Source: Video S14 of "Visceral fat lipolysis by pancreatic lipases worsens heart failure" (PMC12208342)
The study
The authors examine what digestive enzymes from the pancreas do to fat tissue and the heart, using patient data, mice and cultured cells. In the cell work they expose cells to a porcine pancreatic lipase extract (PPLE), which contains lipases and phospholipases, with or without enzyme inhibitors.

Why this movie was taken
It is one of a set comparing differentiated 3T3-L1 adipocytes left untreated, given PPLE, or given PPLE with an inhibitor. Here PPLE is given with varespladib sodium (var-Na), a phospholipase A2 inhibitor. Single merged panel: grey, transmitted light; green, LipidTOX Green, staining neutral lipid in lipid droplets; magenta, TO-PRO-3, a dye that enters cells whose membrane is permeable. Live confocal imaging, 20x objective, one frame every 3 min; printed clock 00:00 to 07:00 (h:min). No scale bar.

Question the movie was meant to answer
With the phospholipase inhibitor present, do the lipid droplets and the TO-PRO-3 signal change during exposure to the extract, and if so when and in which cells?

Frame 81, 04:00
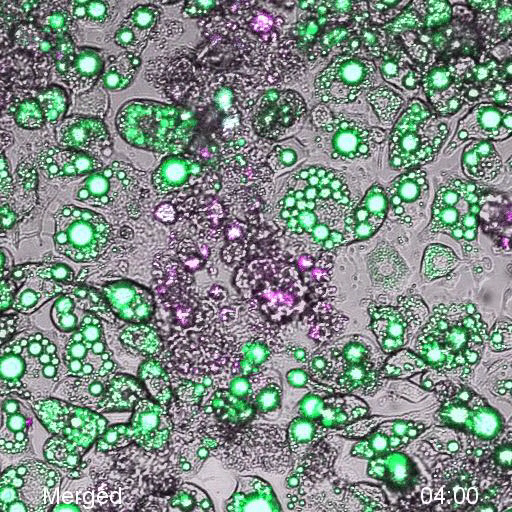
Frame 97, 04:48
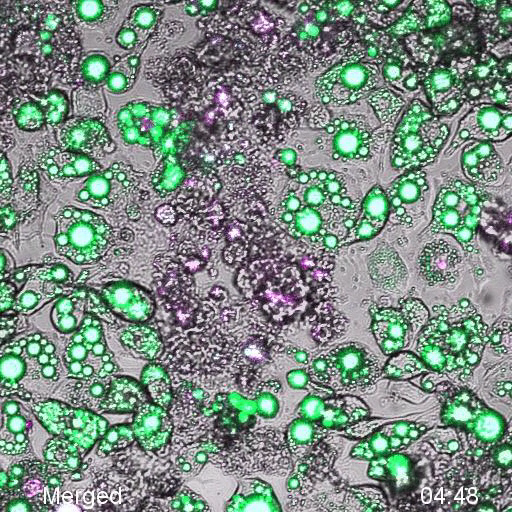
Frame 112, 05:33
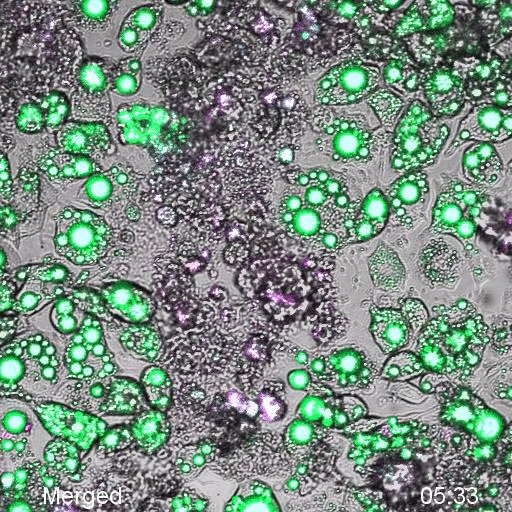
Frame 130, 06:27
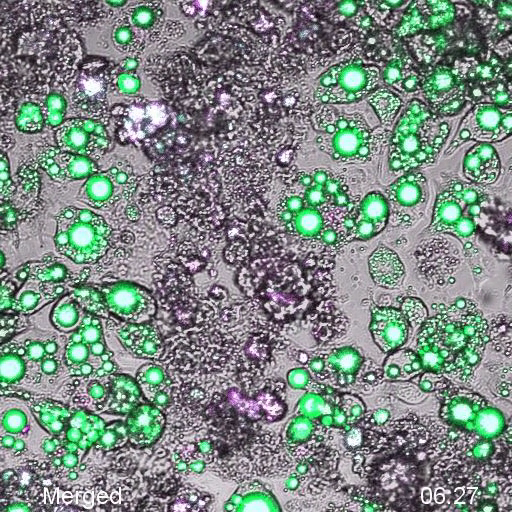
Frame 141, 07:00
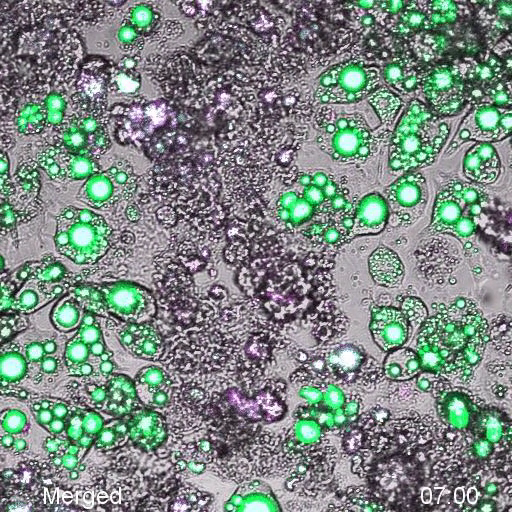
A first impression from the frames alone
Long and variable lag between membrane failure and a fast droplet switch. Seen: some cells gain a TO-PRO-3 spot yet keep LipidTOX for a long time. One has a spot from about 04:06 and reaches the mixed stage only at 06:54-07:00, whereas earlier droplets convert within about 9-18 minutes once started. Known: phospholipid at an oil surface can hinder pancreatic lipase, and phospholipase A2 and colipase can relieve this. Inference: varespladib may act at a second barrier, preserving the droplet's phospholipid monolayer after the plasma membrane has failed. The delay could be a lipase interfacial lag and not only delayed enzyme entry.

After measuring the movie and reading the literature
Fat droplets outlast membrane leak by an hour
In 14 of 14 hand-picked fat cells attacked by a pancreatic enzyme extract, the nucleus took up a leak dye about 0.6 to 2.8 hours before most of the fat-droplet signal was lost, with no detectable difference with or without a phospholipase A2 inhibitor.

When pancreatic extract makes a fat cell leaky, is its fat lost at once? In the 14 cells I could follow, no. The cell named by the first reader gains a TO-PRO-3 nucleus at 04:06. The dye spot fades by about 04:51, small droplets switch near 06:00, and the large one falls below half its green near 06:51-06:57, 165-171 min after the leak. The second named cell is only a partial example: much of its green drops in the frame the nucleus lights up, the rest an hour later. With four more cells, 6 of 6 lag by 36-168 min. All were picked by eye for a visible nucleus.

The proposed cause is not supported. In S13, the same extract without inhibitor, 8 of 8 picked cells lag by 42-135 min. Medians are 88.5 min without and 78 min with varespladib, p = 0.48. The first reader named this result as a refutation. The limits are real: one movie each, and a bootstrap range of -50 to +42 min, so an effect of tens of minutes could hide.

What sets the delay is untested in the extract movies, where lipase is unlabelled. Active lipase is clearly needed: orlistat-treated permeable cells keep their droplets, as do cells with PLA2 alone (Fig 7C) or inactive lipase (Fig S17). With labelled lipase and added PLA2, lipase advances as a front, and three cells with dye-positive nuclei stay lipase-dark until it encloses them. I therefore favour late lipase arrival, at about even odds. Several measurements went against or failed to support it: lipase arrival matched droplet loss only weakly by pixel (r = 0.43), neighbour loss gave no fixed threshold, and droplet size did not predict lag, although small droplets go first within a cell. The delays with added PLA2 were also shorter, about 10-36 min, which fits a PLA2 effect or a different lipase dose. A droplet-surface barrier remains open; a review I opened describes such a lipase delay on phospholipid-coated fat, relieved by phospholipid hydrolysis.

The source paper already gives the order of events, and Fig 6B shows it in one outlined cell, but it says loss paralleled dye uptake and gives no per-cell interval in what I read. What remains new is a modest measurement. A caution for readers is that nuclear dye is brief and late magenta often sits in converted lipid.

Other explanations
1. Varespladib preserves the droplet monolayer (about 10%). For: a review I opened states that lipase on PC-coated triglyceride emulsions shows a delay that PC hydrolysis relieves (PMC8417471); the longest lag is in S14; S18, with added active PLA2, has shorter lags. Against: 8 of 8 S13 cells without inhibitor lag, medians not longer with inhibitor. Power is low.
2. A droplet-surface lag independent of varespladib (phospholipid, perilipin, colipase loading), about 35%. For: long intact stage, then quicker fall in 14 of 14 cells. Against: in S18 conversion follows closely on lipase contact in the 3 cells read. Not separable from entry in PPLE movies.
3. Droplet merging or size sets the lag (about 15% as main cause). For: within cells, small droplets go first; merging near dye onset in several cells. Against: no size-lag correlation over 14 cells; the central S13 cell keeps separate deformed droplets and lags 120 min.
4. Artefact of focus, chroma or thresholds (about 5% for the lag as a whole). Green dips transiently at merging, and the faint S14 cell is rule-dependent, but nuclei with intact droplets are plain in images of both movies.
5. Time in the movie: lag vs onset frame rho = -0.26, p = 0.36. Not supported; late cells are cut off at 7 h.

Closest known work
Nearest, opened: PMC12208342 (source). Same: cells, order of membrane damage then lipase entry then droplet loss, permeable cells with intact droplets without active lipase. Left as new: per-cell lag (14 cells) and its comparison with and without varespladib.
PMC8417471 (review of milk phospholipid digestion; opened by passages): lipase on PC-stabilised triglyceride emulsions exhibits a delay, enhanced by starting PC hydrolysis; cites Borgstrom 1980 and 1982, which I did not read. Same: a known lipase delay and PLA2 relief. Differs: emulsions with bile salts, no cells, no permeability dye.
PMC5678101 (perilipin 1; search abstract only, not opened): calls perilipin a physical barrier on droplets.
The source's ref 32 was not found by search and not read. Searches: checks.

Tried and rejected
Automatic spot detection: hundreds of false spots from chroma drift in S14. Per-pixel lipase arrival vs last green: r = 0.43, median -5 frames, affected by early flooding signal and saturation. Neighbour loss as a clock: no fixed threshold. Size vs lag: none (rho -0.16; S14 -0.14, S13 -0.38, all n.s.); one cell gave radius 0, so the measure is crude. Onset time vs lag: n.s.. Varespladib monolayer idea: not supported by S13. The 9-18 min switch was not reproduced: 18-39 min in S14, 6-51 in S13.

